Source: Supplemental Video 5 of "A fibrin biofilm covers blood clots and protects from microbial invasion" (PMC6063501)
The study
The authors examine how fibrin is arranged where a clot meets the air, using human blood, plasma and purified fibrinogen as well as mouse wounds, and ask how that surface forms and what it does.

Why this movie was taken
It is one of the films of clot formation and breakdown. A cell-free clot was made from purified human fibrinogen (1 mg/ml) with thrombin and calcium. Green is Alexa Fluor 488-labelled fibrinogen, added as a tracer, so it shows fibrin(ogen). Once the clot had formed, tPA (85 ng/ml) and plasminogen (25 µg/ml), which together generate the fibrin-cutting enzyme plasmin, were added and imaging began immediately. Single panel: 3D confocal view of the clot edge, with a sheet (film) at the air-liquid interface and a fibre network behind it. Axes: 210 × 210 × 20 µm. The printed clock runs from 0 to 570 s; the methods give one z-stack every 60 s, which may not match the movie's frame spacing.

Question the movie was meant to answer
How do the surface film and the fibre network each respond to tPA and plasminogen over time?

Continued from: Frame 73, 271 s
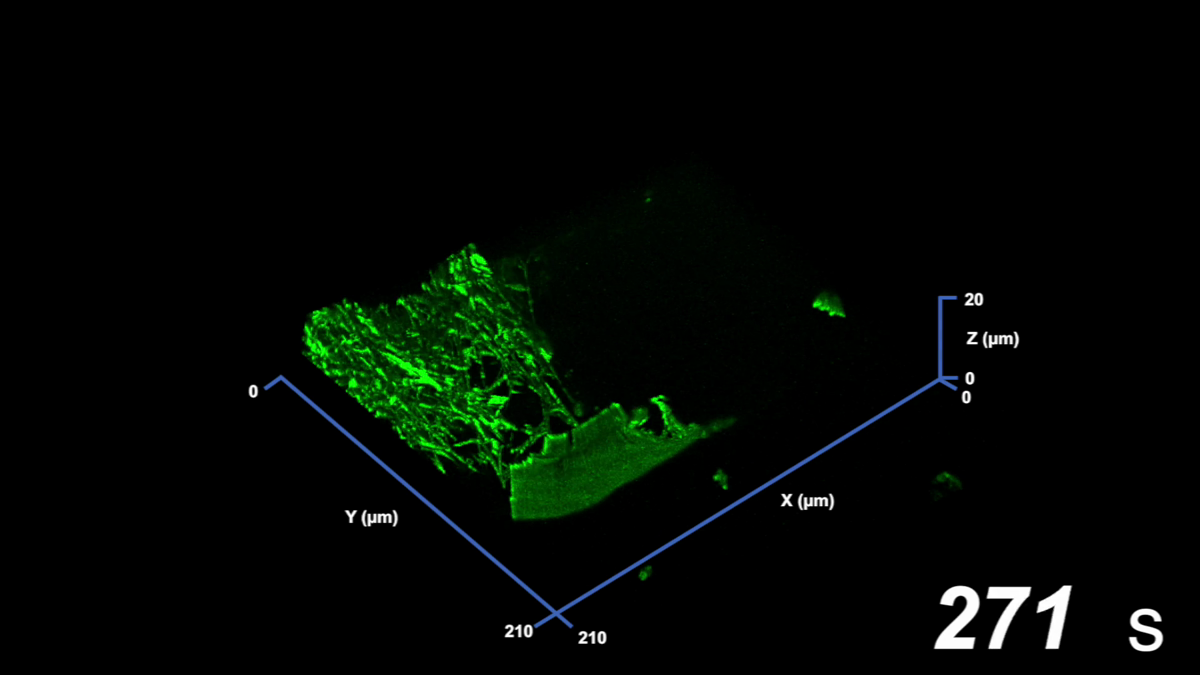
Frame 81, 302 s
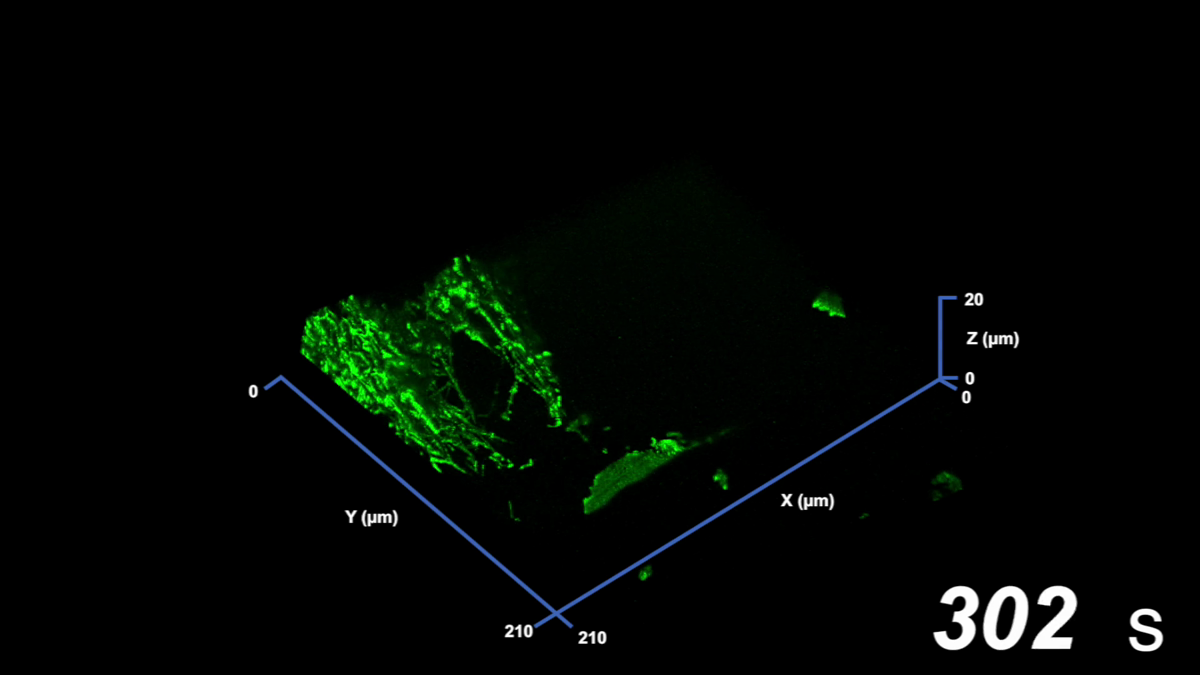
Film and network have now come apart: the strands that tied them together at 271 s are severed, leaving the film as a small island. Its remnant still sits by the crumpled free end, while the broad, smooth part that met the fibres is gone. Losing so much sheet together suggests that plasmin weakened it until it tore, then the freed piece drifted out of view or recoiled. Complete dissolution is also possible, but small detached fragments nearby have persisted, so cut fibrin does not always vanish quickly.

The rounded holes in the network have merged into a large void that divides it into two lobes. They stay joined on the side away from the film, while toward the film only a few thin, broken strands hang into the gap. The network is thus opening from its film side inward. Many fibres now look short and beaded, consistent with cuts along their length and recoil into clumps.

The film has lost a larger share of itself than the network in this step, so nothing here suggests that the film is the tougher form. All this appears in one step just before 302 s, hiding its order.

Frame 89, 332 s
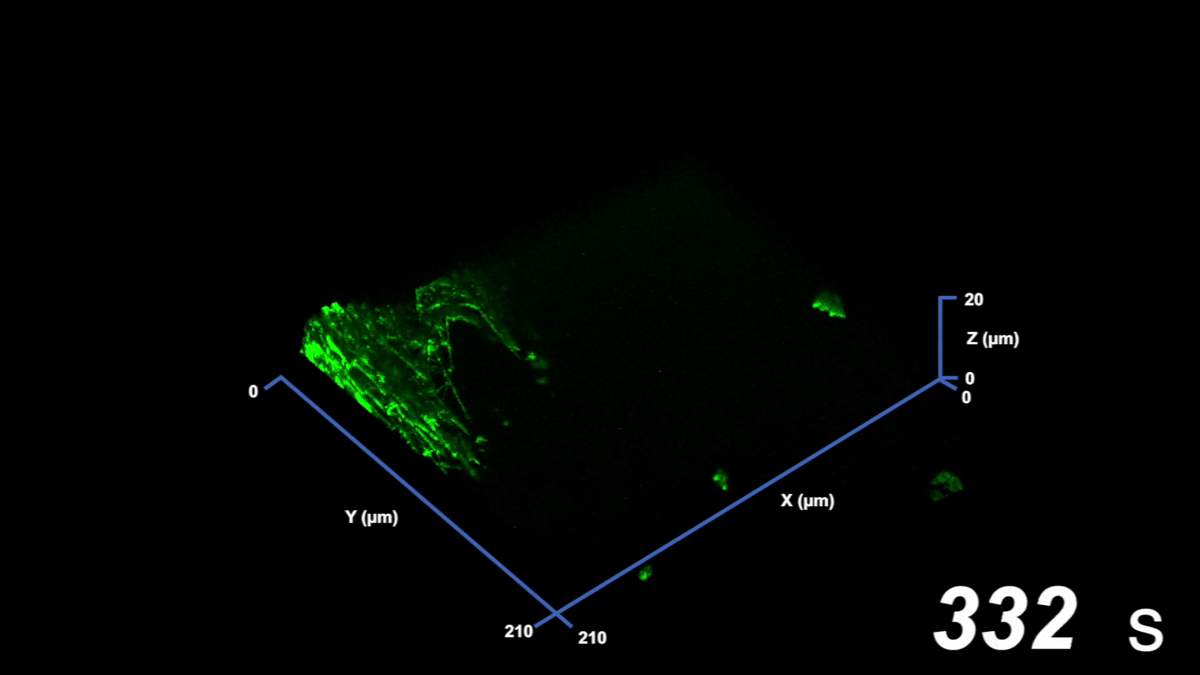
The film is now gone from the imaged volume, while part of the fibre network remains. Its last island vanished in one step, without visible thinning beforehand. Once free of the fibres, it probably floated away or was finished off by plasmin, and this view cannot separate the two. The network thus outlasts the film here, although both began to open at the same spot in the same step.

The network's outlying lobe has shrunk to a faint, curved band of thin strands, and the void is now open toward the film's former position. In the surviving lobe, short, beaded fibres have given way to longer, roughly parallel ones, densest near the volume's edge. Cutting of cross-links probably let the remaining fibres be pulled into line by anchors outside the view, though drift could also comb them.

Several small fragments have stayed in place, so they are probably stuck to a surface. Those beyond the film's former outer face have been gaining signal as the clot dissolves, by sinking into the imaged volume or by collecting released fibrin. Their persistence is therefore weak evidence of slow dissolution.

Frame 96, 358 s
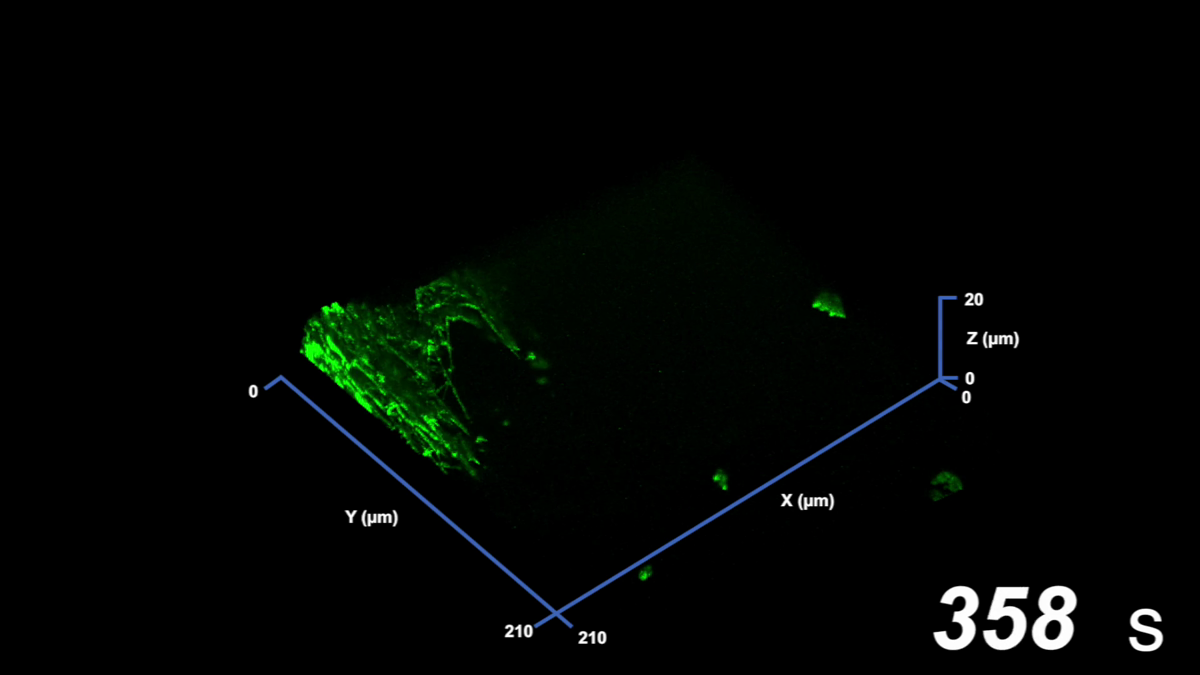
Neither the surviving fibre lobe nor the faint band beside it changes visibly between 332 and 358 s: the same strands stay in the same places at the same brightness, and the detached fragments keep their shape. This is weak evidence that lysis has paused. The earlier steps came about 30 s apart, so this whole interval probably shows a single stack, with plasmin still cutting unseen until the next one.

For the same reason, the fragments' stillness here adds nothing to the case for their being stuck or resistant to plasmin. The comparison also stands where it was at 332 s: the film is gone from this volume, while some fibres remain.

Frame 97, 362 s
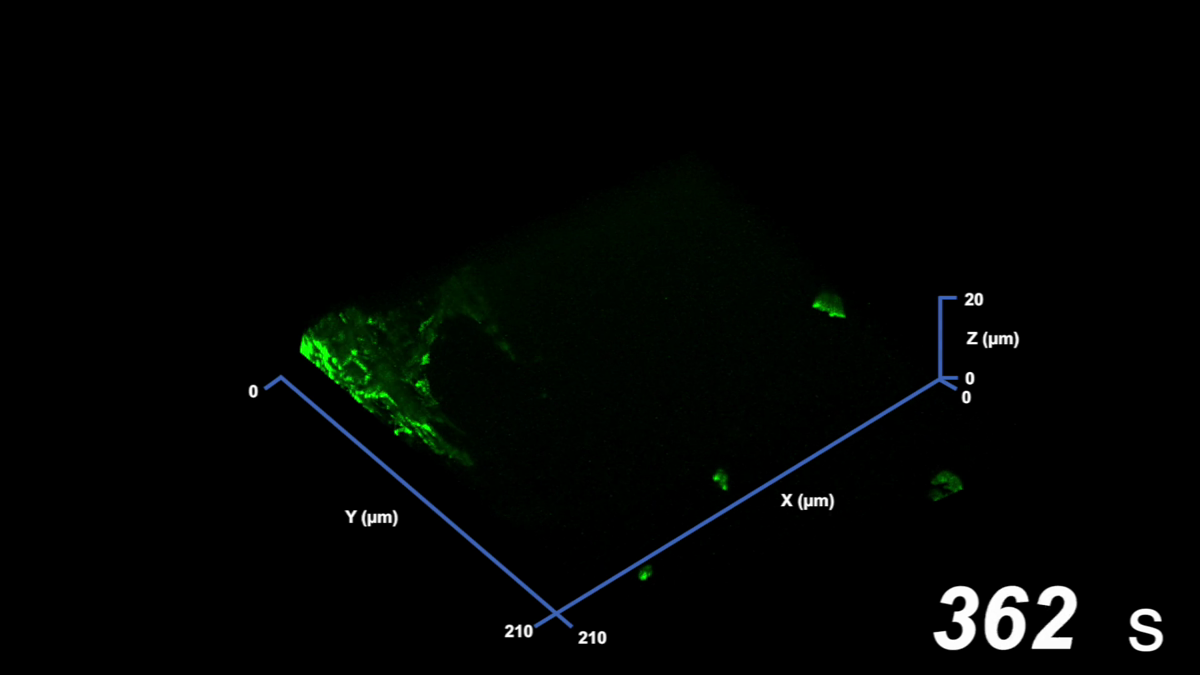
The last fibre lobe is breaking down: its long, parallel strands have given way to short clumps and bent pieces, and much of its interior has dimmed. Plasmin has probably cut strands that were held taut, so they lost their alignment and recoiled, while released fragments carried label away. The clumps probably gather surviving fibrin rather than resisting digestion. The fine strands bordering the void are now ragged clumps, and the neighbouring band has faded to a haze, which could be thinned fibrin or fibres sinking out of the volume. The brightest fibrin lies at the volume's edge, perhaps still supported by clot outside the view.

This step confirms that the stillness up to 358 s was a sampling hold, so the loss accumulated over roughly 30 s, not four.

The detached fragments keep their places across this new stack, which strengthens the case that they are stuck to a surface, but they do not behave alike. The piece cut from the film at 151 to 181 s has lost a few percent of its signal, while those beyond the film's former face gain, one of them by about 40%. The film piece may thus be dissolving slowly, and the others may be sinking into view or collecting released fibrin.

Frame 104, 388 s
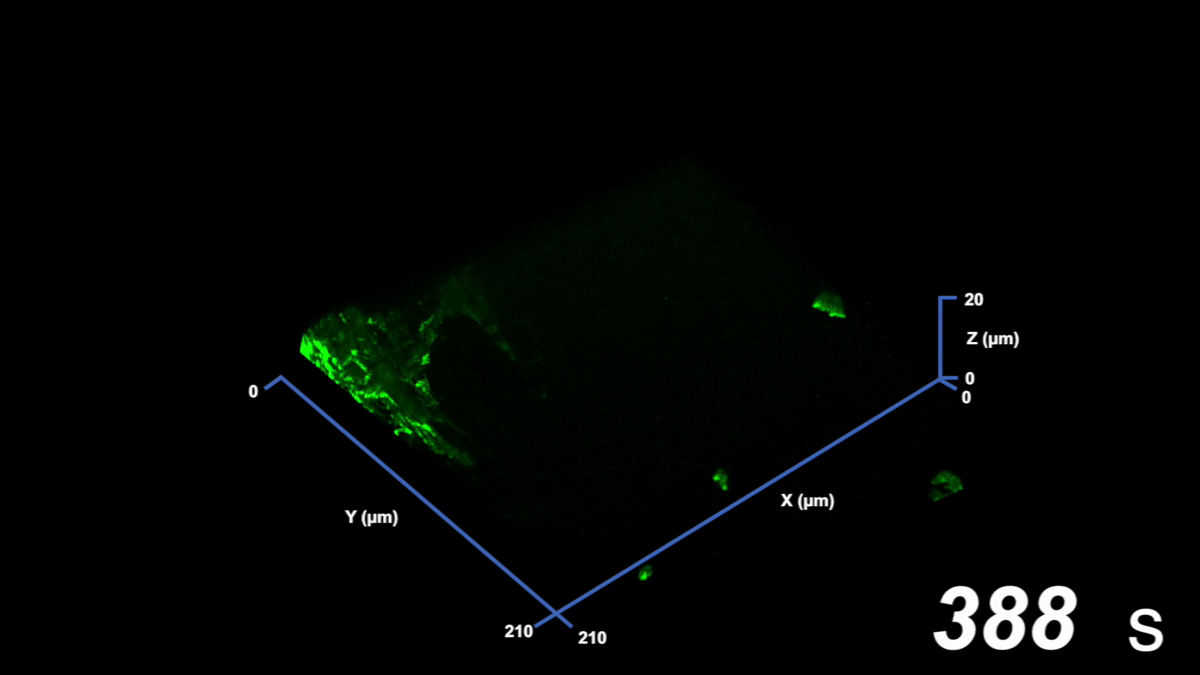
The surviving fibrin shows no further breakdown between 362 and 388 s: the clumps in the last fibre lobe, the ragged strands bordering the void, the hazy band beside it and the detached fragments all keep the same shape, place and brightness. Free or loosely held fibrin pieces would be expected to shift at least slightly over 26 s, and even the finest strands do not, so this interval most likely shows the single stack that appeared at 362 s, as happened between 332 and 358 s.

The stillness is therefore not evidence that plasmin has run out or that the remaining clumps resist it. Cutting probably continues unseen, and the next new stack will test whether these clumps dissolve. The comparison is unchanged: no film has reappeared in this volume, and a remnant of the network persists at its edge.

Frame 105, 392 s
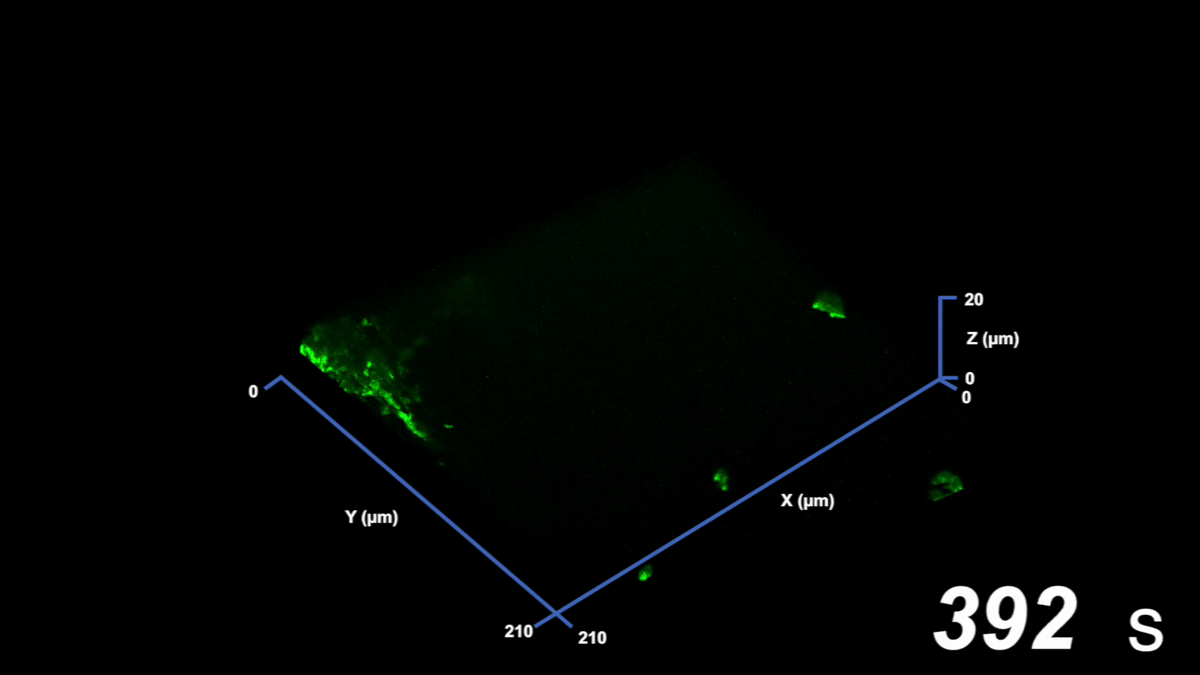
The last fibre lobe is still being lysed and has retreated to a narrow strip at the volume's edge. The ragged clumps that bordered the void are nearly all gone, and the neighbouring haze has almost vanished, so gathering into clumps did not protect that fibrin for long. Plasmin probably dissolved some of it, while pieces cut free could have drifted off or been pulled back with the retreating lobe.

The fibrin that remains lies mostly in a bright, elongated bundle along the edge, with a small piece newly isolated beyond its tip. The bundle probably forms as severed strands recoil toward clot still anchored outside the view, so its brightness reflects compaction rather than resistance.

As suspected, the stillness to 388 s was another sampling hold, and this loss built up over roughly 30 s. The piece cut from the film loses only about 3% of its signal in the same step, so it is being digested far more slowly than the lobe. In single fibres, plasmin works poorly once tension is lost [PMC4340865], and a freed, slack piece may be an example, though poor access to enzyme would do the same. Two fragments beyond the film still gain signal.

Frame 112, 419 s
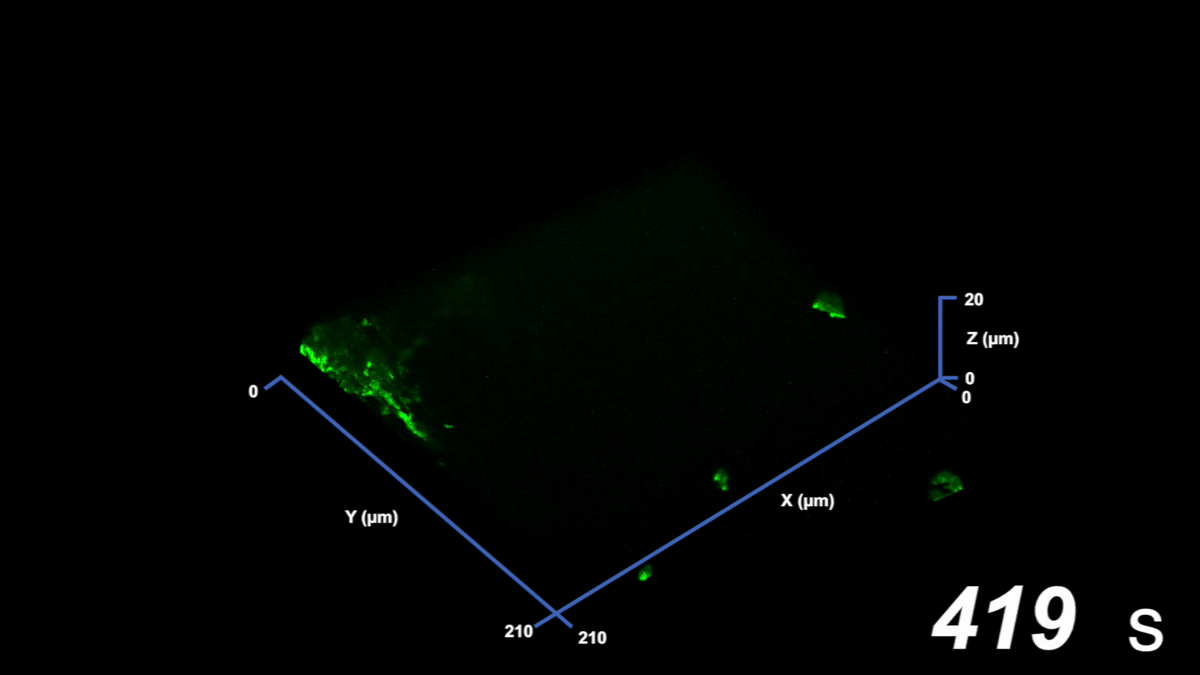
The remaining fibrin shows no further lysis between 392 and 419 s: the narrow lobe at the volume's edge keeps the same bright bundle and the same small piece beyond its tip, and the older detached fragments hold their shape and brightness. The newly isolated piece is the most telling, since fibrin just cut free would be expected to drift or shrink at least slightly in 27 s. Its complete stillness points to another sampling hold on the stack that appeared at 392 s, rather than to a pause in plasmin activity.

This interval therefore cannot show whether the compacted bundle is slowing digestion or merely awaits the next stack, and it adds nothing on the durability of the detached fragments. The comparison stands: no film is visible in this volume, and only a remnant of the fibre network persists at its edge.

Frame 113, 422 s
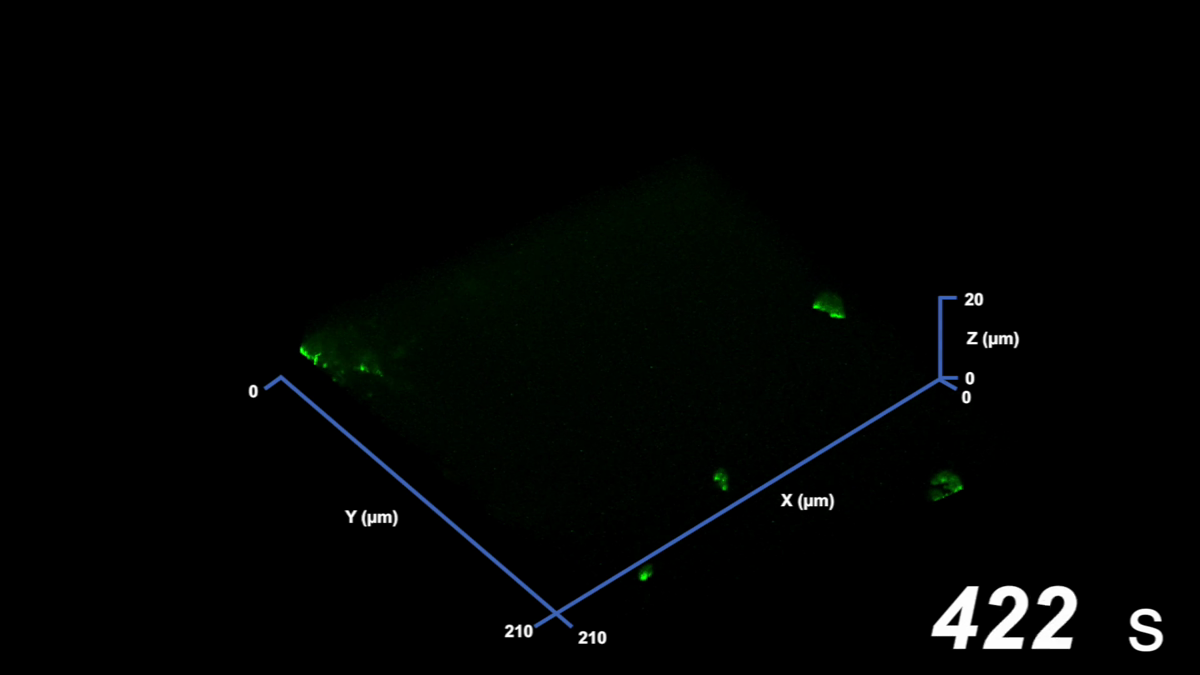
Plasmin has nearly cleared the fibre network from this volume: the bright bundle that dominated the last lobe is gone, leaving a few short clumps at the extreme corner in a faint haze. Compaction therefore did not protect the bundle for more than about one sampling step. Much of it probably dissolved, but once its anchors were cut it could also have recoiled out of view toward clot beyond the edge. The haze could be thinned fibrin, released labelled fragments or out-of-focus fibres.

The small piece cut free by 392 s has also vanished, so its stillness to 419 s was a sampling hold, and this loss built up over roughly 30 s. The older detached fragments stay in place and change by less than a tenth: the piece cut from the film fades slightly, and one beyond the film's former face still brightens. Since a compact bundle disappeared in the same step, compactness alone is a weaker explanation for their survival. Attachment to a surface, loss of tension or poor access to enzyme now seems likelier.

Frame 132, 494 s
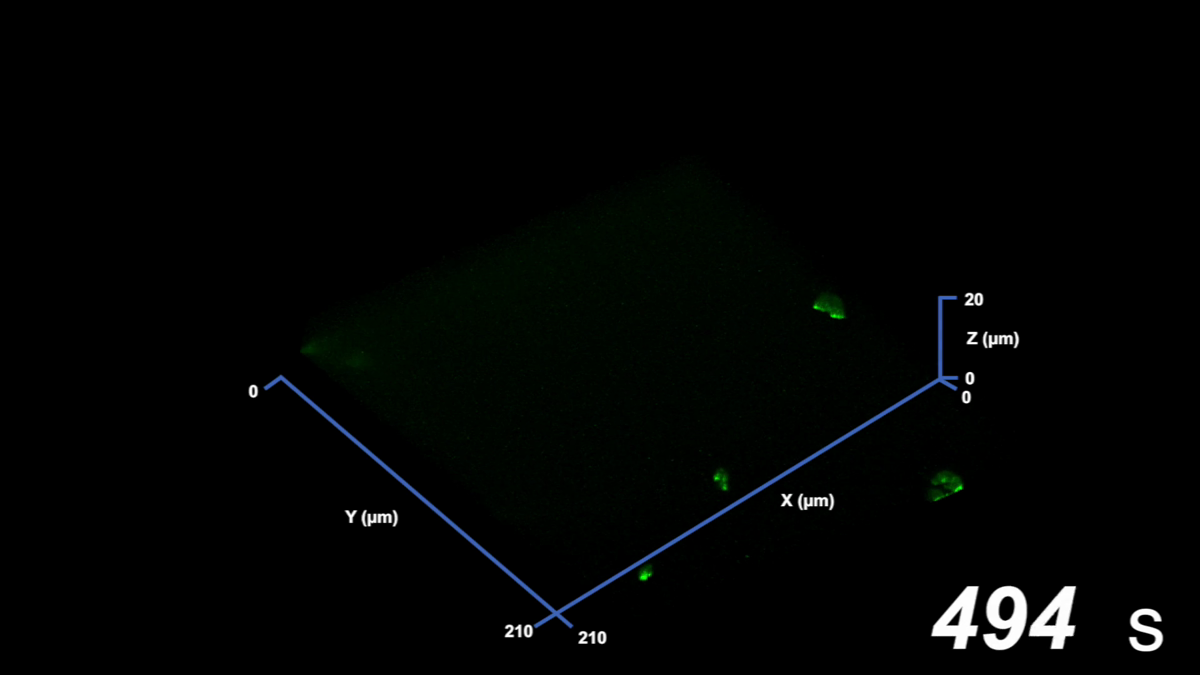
Plasmin has now cleared the last distinct fibres from this volume. The short clumps at the network's corner shrink to one bright point and a dim patch by 453 s, and the point is gone by 483 s, leaving a faint, dimming haze. Two successive losses mean lysis was still active well past seven minutes, with no sign that enzyme had run out. The haze is probably thinned fibrin or soluble labelled fragments diffusing away, though out-of-focus clot beyond the edge could contribute.

The detached fragments stay put as the final clumps vanish, but the piece cut from the film loses about 15% of its signal between 422 and 494 s, so it is probably dissolving, only slowly. Those beyond the film's former face hold steady or gain a little, which argues that bleaching alone is not fading the film piece. Some fibrin therefore goes slowly here, perhaps because it is stuck to a surface, slack or poorly reached by plasmin.

Fibres outlasted the film by about two minutes, but the last ones lay far from the film, where lysis arrived late. Their survival may thus reflect position more than intrinsic resistance.

